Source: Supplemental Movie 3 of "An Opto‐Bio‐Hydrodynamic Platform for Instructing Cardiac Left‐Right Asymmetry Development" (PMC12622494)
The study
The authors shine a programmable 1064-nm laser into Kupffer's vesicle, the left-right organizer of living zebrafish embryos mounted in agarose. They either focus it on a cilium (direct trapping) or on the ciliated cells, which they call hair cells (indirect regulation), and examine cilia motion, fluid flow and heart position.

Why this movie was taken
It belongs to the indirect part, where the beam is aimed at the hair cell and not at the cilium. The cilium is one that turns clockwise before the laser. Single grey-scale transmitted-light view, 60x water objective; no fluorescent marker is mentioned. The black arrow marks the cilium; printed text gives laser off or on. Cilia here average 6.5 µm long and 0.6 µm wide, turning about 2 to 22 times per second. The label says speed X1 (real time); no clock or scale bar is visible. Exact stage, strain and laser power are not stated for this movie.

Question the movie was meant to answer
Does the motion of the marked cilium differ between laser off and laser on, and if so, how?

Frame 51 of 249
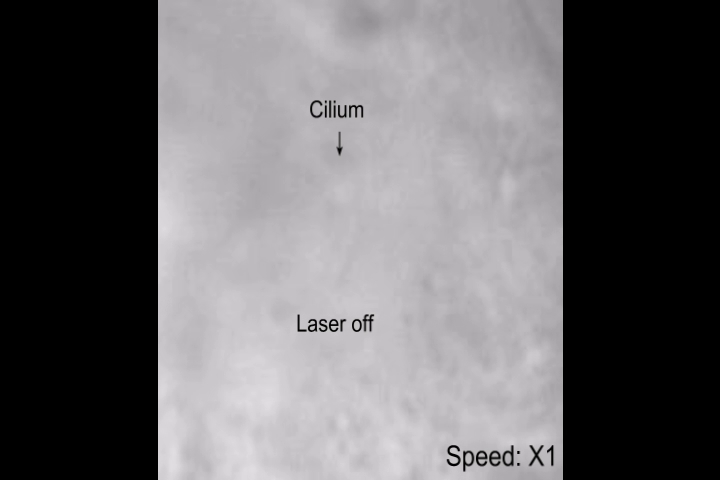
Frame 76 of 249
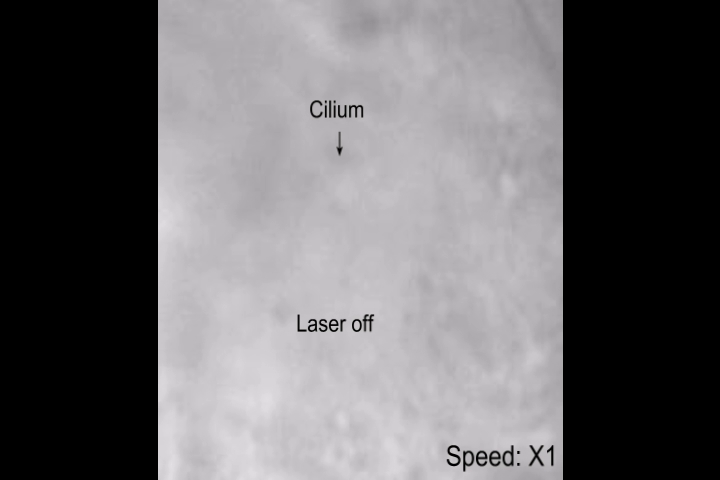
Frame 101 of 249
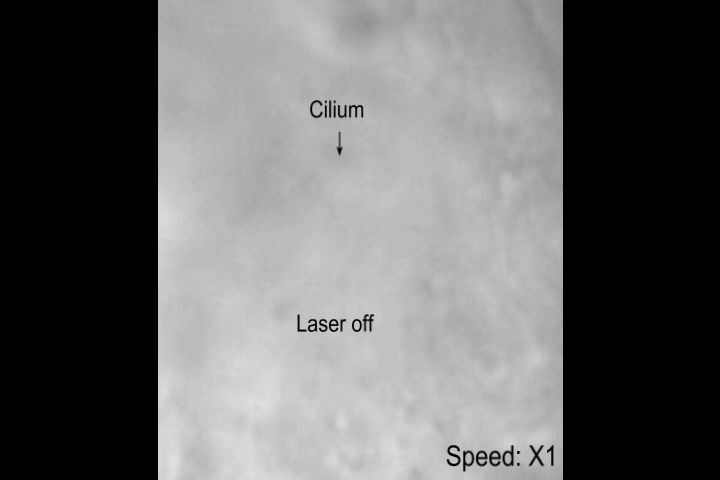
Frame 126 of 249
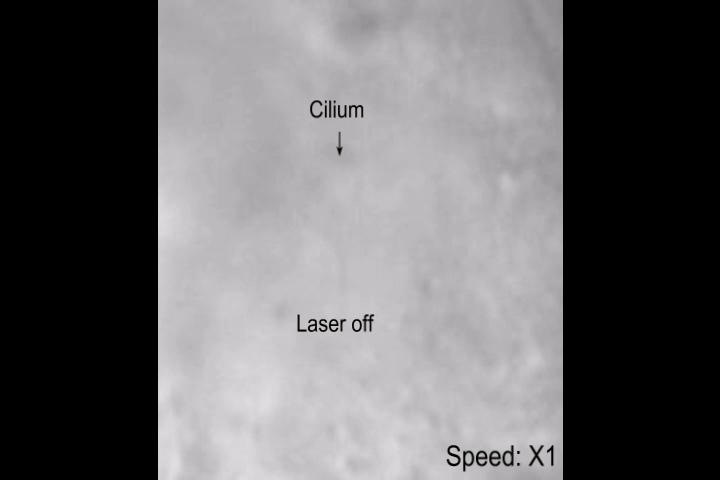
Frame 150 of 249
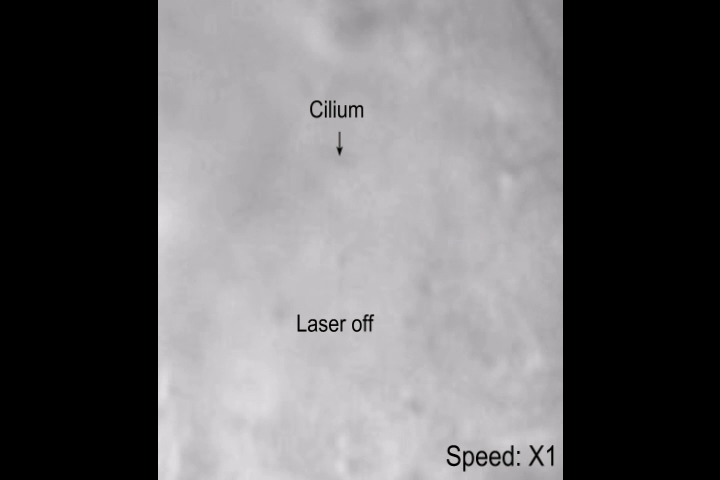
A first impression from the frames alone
The doubling of rate could be a small speed-up of a much faster cilium, strobed by the frame rate. Seen: the marked cilium advances about 0.11 cycle per frame with laser off, 0.18 just after the switch and about 0.26 at the end. The neighbours go from about 0.4 to about 0.44 and 0.5. My summary treated these as true rates. Known: these cilia typically run near 30 turns per second (PMC9816872, cited in the notes), and sharp shafts in single frames mean short exposures, so strobing is possible. Inference: if one whole turn is hidden between frames at an assumed 25 frames per second, the marked cilium runs near 28, 29.5 and 31.5 turns per second. That is a rise of about 6% at first and 13% at the end. The neighbours' first change would then be about 3% and 7%, similar to the marked cilium, whereas the unaliased ratios (1.6, 1.1, 1.25) disagree. A few per cent fits mild warming, and baseline wander shrinks to a few per cent. The same effect could turn a cilium just below the frame rate into an apparent reversal when warmed, as in Supplemental Movie 4. Against it: the stated range of 2 to 22 turns per second, unless that range was itself affected by sampling.

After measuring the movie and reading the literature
Laser-driven cilium speed-up may be largely strobing
In a movie said to show a laser doubling the speed of a rotating cilium, one of two measurable neighbours appears to reverse by passing through the video's sampling limit, so the marked cilium may really have sped up by only about 12 per cent while turning faster than the video can follow.

Cilia of the zebrafish left-right organizer turn about 30-34 times per second in published high-speed work. The source paper reports 2-22 turns per second, rising or reversing when a 1064-nm laser warms nearby cells. The first reader suspected strobing.

What could not be tested comes first: no faster recording exists here, so the marked cilium's hidden turn is inferred.

The reader's numbers hold. The marked cilium advances 0.120 cycle per frame with laser off, then 0.193 and 0.251. Two neighbours about three shaft lengths away go 0.384, 0.453, 0.469 and 0.401, 0.481, 0.450. No repeated frames or visible cut explain this.

One of these three cilia, the top one, reaches half a cycle per frame as the laser comes on and then appears to turn the other way. That is how a rotor looks when it crosses the sampling limit; a real reversal should pass through slow speeds, and none is seen. A different cilium entering that patch is not excluded.

Without hidden turns the three rises are 109, 37 and 22 per cent; with one each they are 12, 11 and 6. The second set is closer to shared warming, though the last is only half the others. The paper states at most 1.6 degrees of heating, about 12 per cent with an assumed Q10 near 2. The spectra alone would also fit cilia of the opposite sense slowing down; warming and faster flow make that less likely.

Movie 4 repeats part of this. From first to last segment four of four cilia shift by roughly 0.14-0.19 cycle per frame, and only the marked one appears to reverse. It replays the same images backwards, as strobing predicts, but so would a stiff rod truly reversing. Against a common shift, the three neighbours stay near baseline for about 100 frames after the laser-on label while the marked cilium seems to slow; all then change near frame 200. The other four movies add nothing decisive.

Figure 3h shows two cilia of opposite sense changing by +3.9 and +4.0 turns per second, as strobing would give. Against it, Methods name a high-speed camera, plotted speeds reach 22 turns per second, and flow rose about 50 per cent. The plots may come from faster recordings; this is open.

I found no paper raising this. Aliasing is well known, so it is a new case of a known kind. Seen: one fold in three cilia. Inferred: the marked cilium's hidden turn. Untested: warming as cause, and the published plots.

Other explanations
1. The marked cilium is truly slow (about 3 to 6 turns/s), with or without an aliased top neighbour (0.22). For: stated high-speed camera, 2-22 rev/s, flow rise, reported fall-off with distance, the non-parallel stages in Movie 4. The fold in 1 of 3 cilia does not exclude it. Against: similar shifts from different starting rates, smooth passage through zero in Figure 3e-f, high-speed literature near 30 Hz.
2. Aliased, but the true sense is opposite, so cilia really slow (0.08; e.g. marked 0.88 to 0.75 cycles/frame, top 0.60 to 0.45). The spectra fit equally well; warming and faster flow argue against it.
3. Aliasing only in the supplementary movie (faster raw recordings decimated), with the plots correct: not tested; compatible with the best explanation for this movie. The plotted reversals in Figure 3e-h argue against it.
4. Hidden cut or playback change: none seen at 151, but a short cut near frame 200 of Movie 4 would explain the abrupt change there. It would not create the direction flip.
5. A different or overlapping cilium entering the top patch at the image edge: not excluded; the same patch and partial conjugate match speak against it.
6. Compression rhythm (12 frames, 0.083 cycles/frame): not near the main-movie peaks, but it contaminates the Movie 4 marked cilium's rate, so its direction carries the evidence, not its rate.
7. True reversal of the top neighbour from +0.40 to -0.48: no slow phase seen.

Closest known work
Nearest opened: PMC5383854 (passages): the same organ's cilia at 33.9 Hz filmed at 500 frames/s, 26 degC; it also quotes 42.1 Hz from another group; no laser, no undersampling. PMC9816872 (opened, passages): about 30 Hz; no laser. PMC12622494 (opened, source): same data, taken as true acceleration and reversal. PMC7720908 (not opened, abstract opening only): aliasing arises in microscopy of dynamic samples. PMC3607980, PMC3555703 (not opened): high-speed video for ciliary beat frequency. What is left as new: measured fold of 1 of 3 cilia in this movie, and the re-reading of the laser effect as mainly strobing. Six searches gave no such re-reading.

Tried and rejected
Searched for duplicate or spliced frames: none found. Per-pixel peak maps missed the neighbours; block spectra found them. Absolute sense from phase gradients was usable only for the main top cilium and the Movie 4 marked cilium. Movie 5's neighbour was too weak. The marked cilium's spectrum is distorted around frames 143-159 by labels appearing, so windows crossing 151 were dropped. Peaks at 0.06 in a check are the search limit, not rates. Exposure blur was not quantified.

